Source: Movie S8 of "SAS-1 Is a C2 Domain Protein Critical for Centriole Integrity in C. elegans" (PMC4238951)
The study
The authors examine what the gene sas-1 does in early worm embryos, using mutants, RNA interference (RNAi), live imaging, antibody staining and electron microscopy. They focus on centrioles, small microtubule-based organelles that the sperm brings into the egg at fertilization.

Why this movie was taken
It is one of the recordings of sas-1(RNAi) embryos, made for comparison with wild-type and sas-1 mutant embryos. RNAi was done by feeding worms over generations, with the aim of lowering both the paternal and the maternal supply of sas-1. The image is time-lapse differential interference contrast (DIC), in grey, a single panel with no fluorescent marker. The recording starts around the time pronuclei appear and covers the first cell cycle. Frames are 5 s apart, 340 frames, about 28 min; the printed clock counts from the start of the movie, followed by the frame number. No scale bar; embryos are about 50 µm long. Parts of neighbouring embryos are visible at the edges.

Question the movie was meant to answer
How do the pronuclei behave, and how does the first cell cycle proceed, in an embryo treated with sas-1 RNAi?

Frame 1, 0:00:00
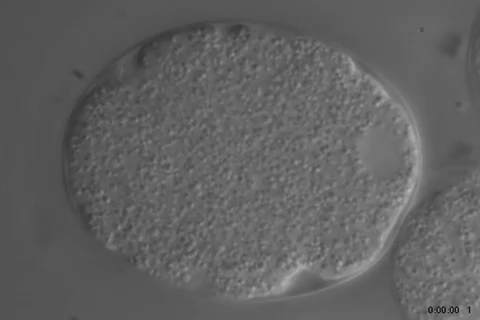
This is a one-cell C. elegans embryo inside its eggshell, packed with yolk granules and other organelles that give DIC its grainy texture. Pronuclei exclude these granules, so they appear as smooth discs. In wild type, the sperm delivers a pair of centrioles as well as DNA. The centrioles recruit maternal pericentriolar material and become two centrosomes, which help trigger cortical polarity at the future posterior. Their microtubules bring the maternal pronucleus to the paternal one, then centre and rotate the pair and build a bipolar spindle. RNAi against sas-1 asks which of these steps fail when the supply from both parents is lowered. Centrioles cannot be resolved here, so their state must be inferred from pronuclear movement and from how the spindle forms and the cell divides.

Meiosis is probably over, because one large, well-formed pronucleus already lies close to the cortex at one end. It could be the paternal pronucleus, which would make that end posterior, but a single frame cannot establish this, and a second pronucleus is not clearly identifiable. The cortex is probably contractile: a deep indentation lies on one flank near that end, and the surface pulls away from the eggshell in places. Such ruffling is normal at this stage, so nothing yet reveals a defect.

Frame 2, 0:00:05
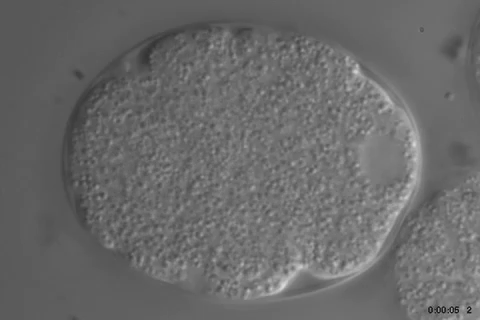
The cortex is still contracting and relaxing, which fits the actomyosin-driven ruffling normal at this stage. Along the flank opposite the deep indentation, one small inward fold has become shallower. Nearer the far end, the surface has pulled further back from the eggshell. The deep indentation itself persists almost unchanged, so individual folds turn over at different rates.

The visible pronucleus has shifted by about a micrometre, sideways along the end of the embryo rather than inward, while the eggshell stayed put. Cytoplasm stirred by the contracting cortex probably carried it, though a small focus change could account for part of the shift. Such a short displacement is not evidence of microtubule-driven migration, and it says nothing yet about whether working centrosomes are present. The pronucleus remains smooth and well defined, so its envelope shows no sign of breaking down. A second pronucleus still cannot be identified with confidence.

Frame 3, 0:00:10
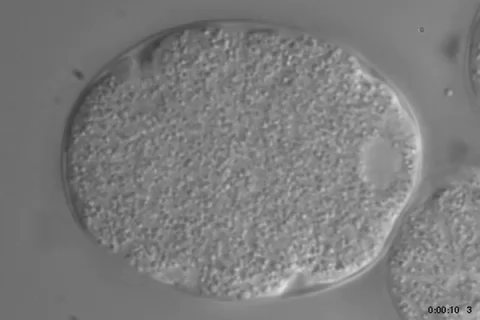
The plane of focus has changed: granules across the whole embryo and in its neighbour look different at once, and debris outside the eggshell has switched contrast. Most of this frame's difference is therefore optical, and only cautious claims about the biology are possible.

The pronucleus is still intact beside the same end of the cell. It now looks slightly narrower and sits a little further from the cortex, with granules between them. A different slice through a sphere would give that appearance, so it is not evidence of inward migration or of pulling by microtubules. The same caution applies to its earlier sideways shift. A granule-poor patch of cytoplasm lies between it and the nearby cortex, but this cannot be called a centrosome without a marker.

The deep fold looks narrower and shallower. Relaxing actomyosin could explain this, but so could the new focal plane. No second pronucleus is clearly visible, so nothing yet bears on the RNAi effect.

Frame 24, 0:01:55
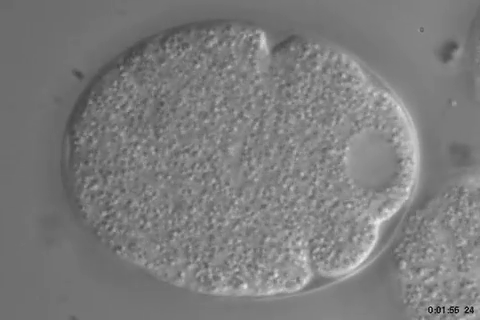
The actomyosin cortex is now contracting strongly, and its activity is becoming regional. A new furrow forms at mid-length on one flank and deepens to face the persistent fold on the other, which has narrowed and shifted toward the pronuclear end. Beside the pronucleus, another fold deepens, relaxes and returns. Meanwhile, folds on the opposite half flatten, leaving a smoother surface.

In wild type, the sperm centrosome helps quiet the nearby cortex, while the anterior keeps ruffling and a pseudocleavage furrow forms between them. If that pattern applies here, the smoothing half is the future posterior, and the visible pronucleus is more likely maternal than paternal, contrary to my first suggestion. This remains a guess: the paired furrows could be transient ruffles, and no second pronucleus is clear.

The pronucleus has become rounder and perhaps larger, probably through nuclear import, although refocusing contributes. It drifts inward only about a micrometre, which cytoplasmic flow could explain; directed migration has not visibly begun.

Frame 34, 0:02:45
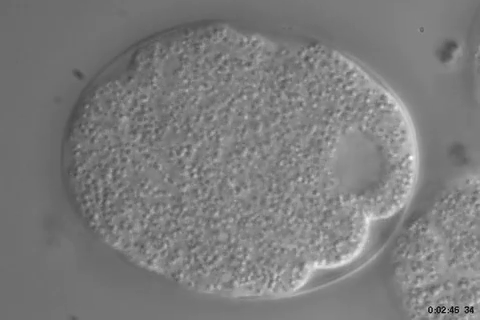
The actomyosin cortex is still remodelling its folds rather than settling into a stable pseudocleavage furrow. The mid-length furrow relaxes into a shallow dip within about half a minute. The deep fold opposite briefly pinches tighter, then opens into a shallow step as the cortex between it and the pronuclear end draws away from the eggshell. The fold beside the pronucleus persists and sharpens.

A new indentation also forms on the shoulder of the opposite half, so that half has not stayed quiet. This weakens my earlier guess that it is the smoothing posterior, and with it the case for calling this pronucleus maternal; the paired furrows were transient.

The pronucleus moves about 2 µm inward, mostly near the end, and granular cytoplasm fills the widened gap behind it. The neighbouring cortex is moving inward too, so pushing or cytoplasmic flow could explain this as well as early microtubule-based migration. No second pronucleus is clear, so centrosome function remains untested.

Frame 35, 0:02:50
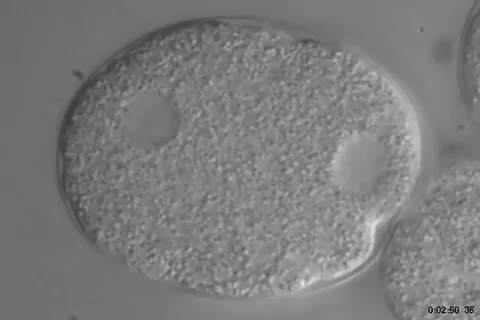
The embryo contains two well-formed pronuclei at opposite ends, so it most likely holds one from the sperm and one from the egg after completed meiosis. The second did not form in these 5 s: a refocus brought it into view, with granule texture changing everywhere at once. My earlier failure to find it therefore reflected the focal plane.

Both pronuclei are smooth and about 8 µm across, so both have probably decondensed their chromatin and grown by nuclear import. Their centres lie roughly 30 µm apart, so they have not met. In wild type, microtubules from the sperm's centrosomes would draw the maternal pronucleus across this gap. Whether that happens here is the first real test of centrosome function, but no directed approach can be judged yet. Neither position nor size shows which pronucleus is paternal.

The fold beside the first pronucleus persists; its shallower look and the flatter cortex elsewhere could be relaxation or the new plane.

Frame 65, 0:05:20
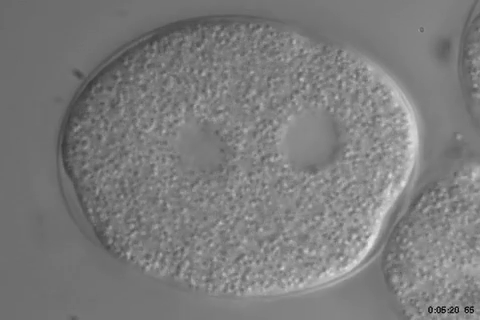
The two pronuclei are now migrating toward each other, roughly halving the distance between their centres from about 30 to 15 µm. The one beside the persistent fold moves first; the other barely shifts for most of a minute, then speeds up as its partner slows. Each has covered about 8 µm, sustained and directed inward, which is hard to explain by ruffling alone. Microtubules probably drive much of it, perhaps nucleated by a surviving sperm-derived centrosome, although cytoplasmic flow may help. This argues against complete loss of microtubule organisation, but not for two intact centrosomes.

In wild type, the maternal pronucleus usually travels much farther, and the two meet in the posterior half. Here the shares are similar and the gap lies near mid-cell, so parental identity stays open.

Cortical contractility shifts rather than simply fading. The deep fold opens into a shallow concavity, but from about 0:03:30 a new dip forms at the opposite end, and by 0:05:00 the cortex there has drawn well away from the eggshell before smoothing out. No stable pseudocleavage furrow has formed. One pronucleus looks smaller and fainter, more likely from lying out of focus than from envelope breakdown.

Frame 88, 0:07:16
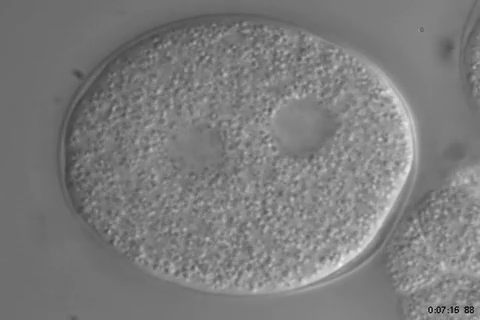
The pronuclei have stopped converging: their centres stay about 15-16 µm apart for nearly two minutes. In wild type, once microtubules from the sperm centrosomes capture the maternal pronucleus, it usually speeds up until the two meet. A stall at this range suggests weak or absent centrosomal pulling, as expected if centrioles were lost, though slow migration is still possible. It also weakens my earlier case for a surviving microtubule organiser; contraction-driven flow may have helped the approach, because movement stopped about when the cortex quieted. Flow alone is less likely to suffice, since pronuclei fail to migrate in zygotes whose microtubules are depolymerised (PMC6417861).

The fold near the clearer pronucleus briefly deepens again, then opens within about 40 s into a nearly smooth surface, while the gap at the opposite end narrows. Actomyosin contractility is probably winding down with no pseudocleavage furrow.

The clearer pronucleus shifts about 2 µm sideways but keeps nearly the same diameter, about 8 µm, so no nuclear growth shows in this plane. Its partner is still blurred by overlying granules, so its size is uncertain. Neither shows clear envelope breakdown.

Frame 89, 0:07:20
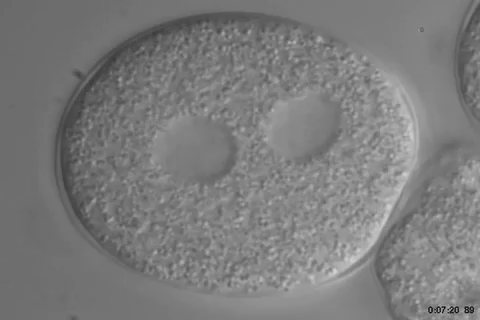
Both pronuclei are intact and have grown well beyond the roughly 8 µm seen at 0:02:50. One now measures about 11 µm across and its partner about 10 µm, so nuclear import has probably continued in both. The previously blurred pronucleus did not enlarge in these few seconds: a refocus brought its middle into view, confirming that its faintness came from the focal plane rather than envelope breakdown. With both envelopes sharp, the embryo has not yet reached pronuclear envelope breakdown, and the cell cycle is still in interphase or prophase.

The sharper view also supports the stall. The centres remain about 15 µm apart, and some 4-5 µm of granular cytoplasm still separates the two envelopes. No distinct granule-free centrosomal zone stands out beside either pronucleus. That fits weak or missing centrosomes, but DIC in one plane cannot exclude them. Similar size and position still leave parental identity open.

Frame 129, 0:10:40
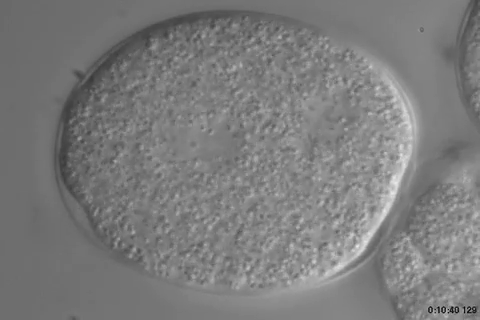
The embryo has entered mitosis with its pronuclei still apart: both envelopes have apparently broken down without the two ever meeting. They stayed round and sharp until about 0:09:00. By 0:09:35 the one nearer mid-cell had a ragged outline, and its partner was shrinking. At 0:10:40 only granule-poor patches remain, with granules scattered inside them. This invasion suggests true breakdown by mitotic kinases rather than defocus.

Before breakdown, the gap between centres widened from about 15.5 to 17.5 µm, mainly because the pronucleus nearer a pole drifted back about 3 µm. Slow migration no longer explains the stall; any forces holding or drawing the pair together were probably too weak to keep the gap closed. That fits weak or absent sperm-derived centrosomes, while the cytoplasmic cell-cycle clock ran on.

No bipolar spindle with clear centrosomal zones is visible, so the two chromosome sets probably start mitosis separately. The cortex is dipping away from the shell at the far end, perhaps from renewed contractility.

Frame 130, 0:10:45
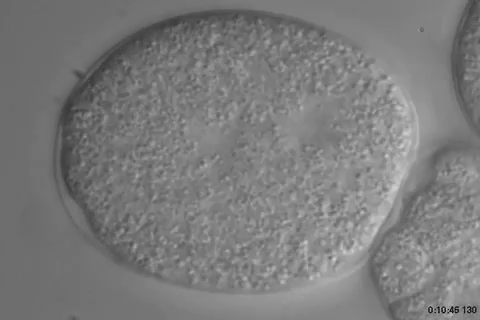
The embryo appears to be in mitosis with its two chromosome sets still in separate territories. The focus was changed here, so granule texture shifts across this embryo and its neighbours at once, and 5 s of biology cannot be separated from it. The new plane is still a useful second look: two granule-poor patches remain, with granular cytoplasm between them, and neither has regained the sharp rim of an intact pronucleus. That supports envelope breakdown over defocus. The patches now contain fewer granules, so some I described as invading them may simply have lain above or below; the lost outline is the stronger evidence.

The patches look a few micrometres closer, but a different slice through irregular regions could explain that. No single bipolar spindle joins them, and neither is flanked by a clear pair of asters. This fits missing or weak centrosomes, although spindle microtubules and chromosomes cannot be resolved here, so acentrosomal microtubule assembly around each chromosome set remains possible.

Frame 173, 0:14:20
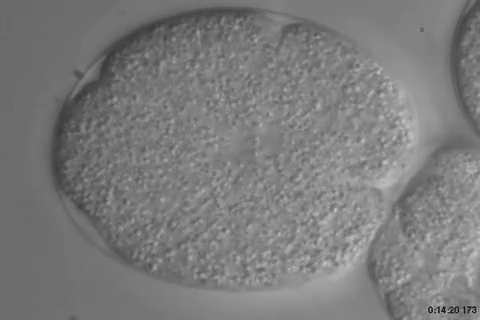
The embryo gathers its two chromosome territories after envelope breakdown, then attempts cytokinesis without a recognisable bipolar spindle. The granule-poor territories close from about 13 to 6 µm apart by 0:11:25, mainly because the one nearer the pole moves toward the one at mid-cell. Around 0:11:50-0:12:15, rows of granules and clear streaks radiate from the mid-cell territory. A microtubule array is probably centred there and drawing its partner in, so microtubule organisation is not wholly lost. It could be monopolar, from a surviving organiser, or nucleated by chromatin; DIC cannot tell. The pair then lingers as small lobes about 5-6 µm apart. No wild-type-like anaphase elongation or pole rocking is visible, which still supports a centrosome defect.

Several cortical sites ingress instead of one ring at mid-cell. The flank facing the neighbour begins folding around 0:12:30 and deepens into a cleft. The opposite flank forms a second notch from about 0:13:10, and a third, shallower dip, present since about 0:11:55, persists near the far end. Furrowing begins about three minutes after envelope breakdown, so cell-cycle timing probably activates RhoA and actomyosin roughly on schedule, while no well-separated pair of asters focuses contractility at one plane. The furrows have not met, so they may still regress.

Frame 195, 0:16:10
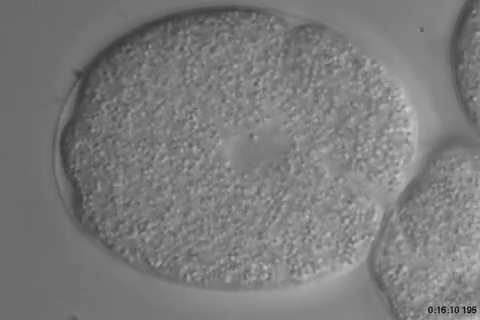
The embryo is probably leaving mitosis without having segregated its chromosomes or divided. The two small granule-poor lobes at mid-cell enlarge and close the gap between them, mostly after about 0:15:15, and by 0:16:10 they form one irregular clear region about 9-10 µm long. Nuclear envelopes are probably reforming around decondensing chromatin and growing by import, although the rim is still ragged and DIC cannot tell one fused nucleus from several touching ones. The chromosome sets stay together rather than moving to opposite poles, which argues against a working bipolar spindle.

The furrows have not advanced to meet. The cleft facing the neighbour closes up at the surface, leaving an oblique granule-poor streak that may be residual apposed membrane or cleared cytoplasm. The opposite notch narrows and becomes shallower. At the far end, small dips form, shift and flatten. Actomyosin is still active but scattered, probably because no pair of asters and no midzone sustain one ring.

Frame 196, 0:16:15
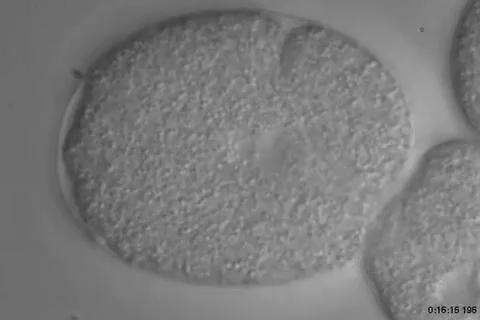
The embryo still holds an incomplete furrow and a central nuclear region, probably in mitotic exit. The focus was changed here, altering granule texture in this embryo and its neighbour together, so the differences mostly show another depth of the same cell rather than 5 s of change.

At this depth, the cortex on the flank away from the neighbour folds inward as a distinct, curved cleft reaching roughly 8-10 µm into the cytoplasm. My last note's shallowing notch therefore described only one plane; actomyosin has ingressed much further here. The oblique clear streak on the neighbour's side is no longer evident, so the two furrows lie at different depths or orientations and do not form one visible ring cutting the cell in two.

The granule-poor region near mid-cell looks fainter and displaced toward the neighbour's end, as a different slice through an irregular nucleus, or several nuclei, could explain. No separated daughter nuclei appear, which still fits failed segregation.

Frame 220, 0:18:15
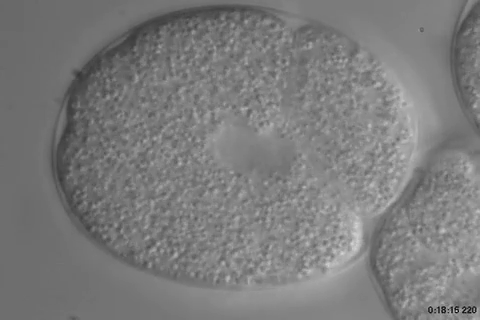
The embryo is probably rebuilding its nuclei after mitosis without chromosome segregation. The central granule-poor region grows to about 12-13 µm long after 0:16:25, when this depth is back in view. It keeps two lobes: a faint boundary separates them until about 0:17:25, and a notch still marks their junction at 0:18:15. Continued nuclear import would explain the growth. Two nuclei lying side by side, perhaps one from each gathered chromosome set, are the simplest reading, although fusion or overlap in depth remains possible. No second nucleus appears on the far side of the furrows, supporting the absence of a working bipolar spindle.

Cytokinesis remains incomplete but has not stopped. The notch facing the neighbour nearly closes around 0:16:55-0:17:15, then reopens and deepens, while the opposite cleft persists and narrows at its mouth. Both now lie in one plane, with granule-poor streaks running inward, so I was too quick to say that they form no common ring. If they met, the nuclear region would lie wholly in the larger part, leaving the smaller apparently anucleate. Shifting dips at the far end show contractility is still scattered.

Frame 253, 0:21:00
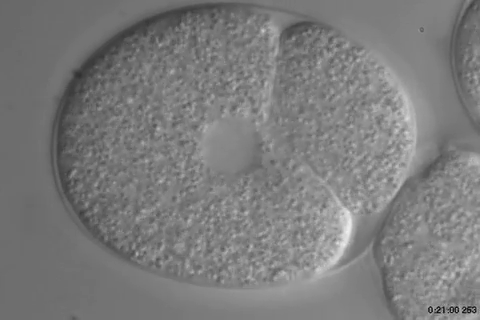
The embryo is carrying cytokinesis close to completion, even though its chromatin has not visibly been shared out. The two furrows deepen toward each other, the one facing away from the neighbour first, then the neighbour-side one from about 0:20:05. Crisp lines of apposed membrane replace the granule-poor streaks, so actomyosin ingression has not regressed, as I thought it might. Their tips are still about 8 µm apart at 0:21:00, with granular cytoplasm between them, so the cut is incomplete in this plane. Contractility is no longer scattered: the dips at the far end have flattened.

One nucleus has rounded into a smooth disc about 8 µm across, probably as a sealed envelope imports protein. It comes from only one of the two lobes, by about 0:19:10; granules gradually cover the other, which is either a second nucleus leaving the plane or cleared cytoplasm being refilled.

The disc lies in the larger part and no nucleus is visible in the smaller, supporting failed bipolar segregation.

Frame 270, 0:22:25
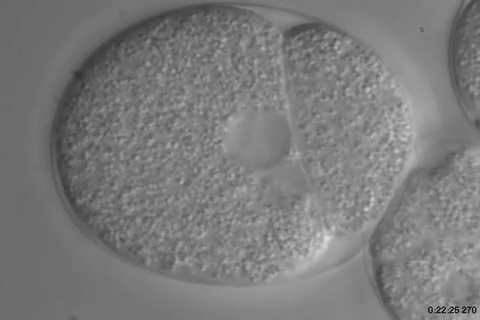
The embryo has apparently divided into two cells, with all its visible nuclear material in the larger one. The furrow tips close the roughly 8 µm gap by about 0:21:40, leaving a continuous line of apposed membrane in this plane. A focus change at 0:21:05 falls within this interval, so part of the closure may reflect depth, and other depths could remain open. The bent partition then straightens as the larger cell's bulge near the neighbouring embryo draws back, probably as cortical tension relaxes.

The rounded nucleus grows slightly and moves some 3.5 µm until it abuts the partition. Beside it in the same cell, a second granule-poor body appears abruptly at that focus change, with a fine boundary between them by 0:21:40. The other lobe was therefore probably a second nucleus lying out of plane. It may contain the other parental chromosome set or missegregated chromosomes; DIC cannot tell. No nucleus is visible in the smaller cell, so cleavage proceeded without bipolar segregation.

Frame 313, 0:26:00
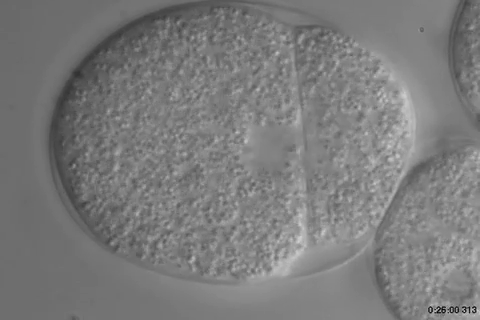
The larger cell appears to be entering a second mitosis, so the cytoplasmic cell-cycle clock has kept running after a division that did not share out the visible nuclei. Its nucleus stays round and grows only slightly until about 0:24:50. By 0:25:25 its outline is ragged, and by 0:26:00 a smaller, irregular granule-poor patch remains against the partition. Mitotic kinases have probably dismantled the envelope, roughly 16 minutes after the first breakdown. The gradual loss of the rim while the partition stays sharp makes defocus alone less likely.

The second body beside it fades somewhat earlier, between about 0:24:05 and 0:25:00, while its neighbour's rim is still intact. It may have left the focal plane or broken down first. No paired asters or bipolar spindle are recognisable yet, though it is early to judge this mitosis.

The partition persists and straightens, so cytokinesis appears stable in this plane. The smaller cell has a faint granule-poor zone along it, but no rimmed nucleus; an oblique partition or out-of-focus material could produce that zone.

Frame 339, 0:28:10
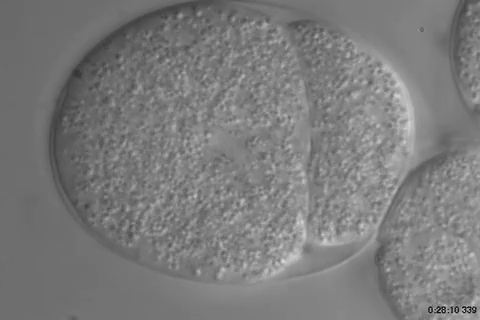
The larger cell remains in its second mitosis without building a recognisable bipolar spindle. After envelope breakdown, its granule-poor territory moves about 5 µm off the partition, mostly by 0:26:45. It then lingers deeper in the cell as a shrinking, irregular patch with granules mixing in. Microtubules assembling around the chromatin or cytoplasmic flow could move it, though drift out of focus may add to the shrinkage. No paired asters flank it and no anaphase elongation is visible, so the failure resembles that of the first mitosis.

The partition bows slightly into the smaller cell, probably because the larger cell's actomyosin cortex stiffens as it rounds in mitosis. The boundary holds and no new furrow appears. The smaller cell's granule-poor zone has faded and it still shows no rimmed nucleus, so it is probably anucleate.

Throughout the recording so far, the pronuclei never visibly met and neither mitosis showed bipolar segregation, yet cycling and cleavage continued. This fits impaired centrosome function, but the radial granule pattern in the first mitosis shows that some microtubule organisation probably survived, and DIC cannot show whether centrioles were missing or merely inactive.

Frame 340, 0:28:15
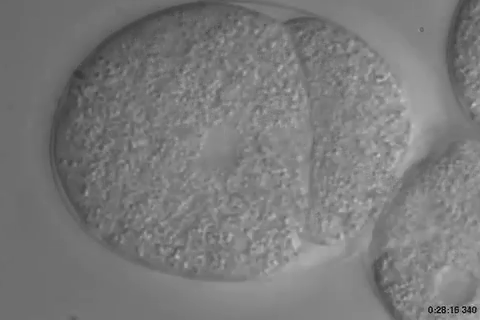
The larger cell still appears to be in its second mitosis with its chromatin in one central territory. The focus was changed here, altering granules in all the embryos at once, so this is another depth of the same cell, not 5 s of change. At this depth the territory is a compact granule-poor patch about 6 µm across, more distinct than the irregular one seen before. The shrinkage I described was therefore at least partly territory lying out of plane.

The patch has soft edges, whereas a nucleus in the neighbouring embryo now shows a clear rim, which supports envelope breakdown here, although early reassembly remains possible. No paired asters or elongated spindle flank it, so evidence for a bipolar spindle is still lacking; a monopolar or acentrosomal array cannot be excluded.

The partition is continuous at this second depth, strengthening the case for completed cytokinesis. The smaller cell again shows no rimmed nucleus, so it is probably anucleate.

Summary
In a wild-type one-cell embryo, sperm-derived centrioles organise centrosomes whose microtubules unite the pronuclei and build a bipolar spindle. Actomyosin then divides the cell between the separated chromosome sets.

Here, two pronuclei are visible at opposite ends by 0:02:50, about 30 µm apart. They approach to about 15 µm by 0:05:20 while the cortex is still contracting in places, then stall as it quiets and drift slightly apart. Their envelopes apparently break down between about 0:09:00 and 0:10:40 without a visible meeting. The granule-poor territories then gather near mid-cell by about 0:11:25, and granules briefly align radially around one of them, but no bipolar spindle or anaphase elongation appears. Furrows start at several sites from about 0:12:00. Nuclear material re-forms centrally as two adjoining lobes from about 0:15:15, and a rounded nucleus is present by 0:19:10, with a second body beside it in view from 0:21:05. Two furrows close by about 0:21:40, leaving all visible nuclei in the larger cell. That cell probably enters a second mitosis by 0:25:25-0:26:00, again without a recognisable bipolar spindle. The cytoplasmic clock and contractile cortex therefore keep working while chromosome segregation fails.

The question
The movie answers this clearly for this embryo's outward behaviour, but only partly for its cause. The pronuclei form and grow but do not visibly meet: 0:02:50 shows them apart, and two territories remain separate at 0:10:45, after apparent envelope breakdown. In the study's wild-type recording, by contrast, the pronuclei meet by about 4.5 minutes and an elongated spindle precedes the furrow. Mitosis here proceeds without a recognisable bipolar spindle. At 0:18:15, furrows ingress beside an unsegregated nuclear region, and 0:28:15 shows a small, apparently anucleate cell beside a larger one with a single visible granule-poor territory. This fits impaired centrosome function, but DIC cannot show whether centrioles are absent, unstable or inactive, and the radial pattern suggests that some microtubule organisation survives. Single-plane imaging, refocusing and a single treated embryo limit the conclusion.

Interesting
1. Both pronuclei move about 8 µm inward, then stop as the cortex quiets. Flow or a transient microtubule organiser could explain this; pronuclei fail to migrate in zygotes treated with nocodazole (PMC6417861), so microtubules probably contribute. The movement is fairly certain, its cause uncertain. Imaging GFP::tubulin, a centriole marker and myosin, with particle tracking of yolk granules, would separate the two.

2. An off-centre division finishes without a visible bipolar spindle, roughly nine minutes after furrowing starts, against two to three minutes in the wild-type recording. Residual polarity or a displaced microtubule array may position it; zygotes without centrosomes usually still polarise, often with PAR-2 at both poles (PMC6417861). Closure is well supported at two depths, and the smaller cell is probably anucleate. PAR-2, myosin and membrane markers with z-stacks, plus depletion of PAR proteins, could test this.

3. The chromosome territories converge from about 13 to 6 µm within roughly 40 s of 0:10:45, although the intact pronuclei had stalled, and granules radiate from the mid-cell territory at about 0:12:00. A monopolar array from a surviving organiser, or chromatin-nucleated microtubules, could pull them together once the envelopes are gone. I am fairly sure of the convergence, moderately sure of the radial pattern, and unsure of the mechanism. Histone, tubulin and centriole-marker imaging, with microtubules depolymerised at breakdown, could test it.

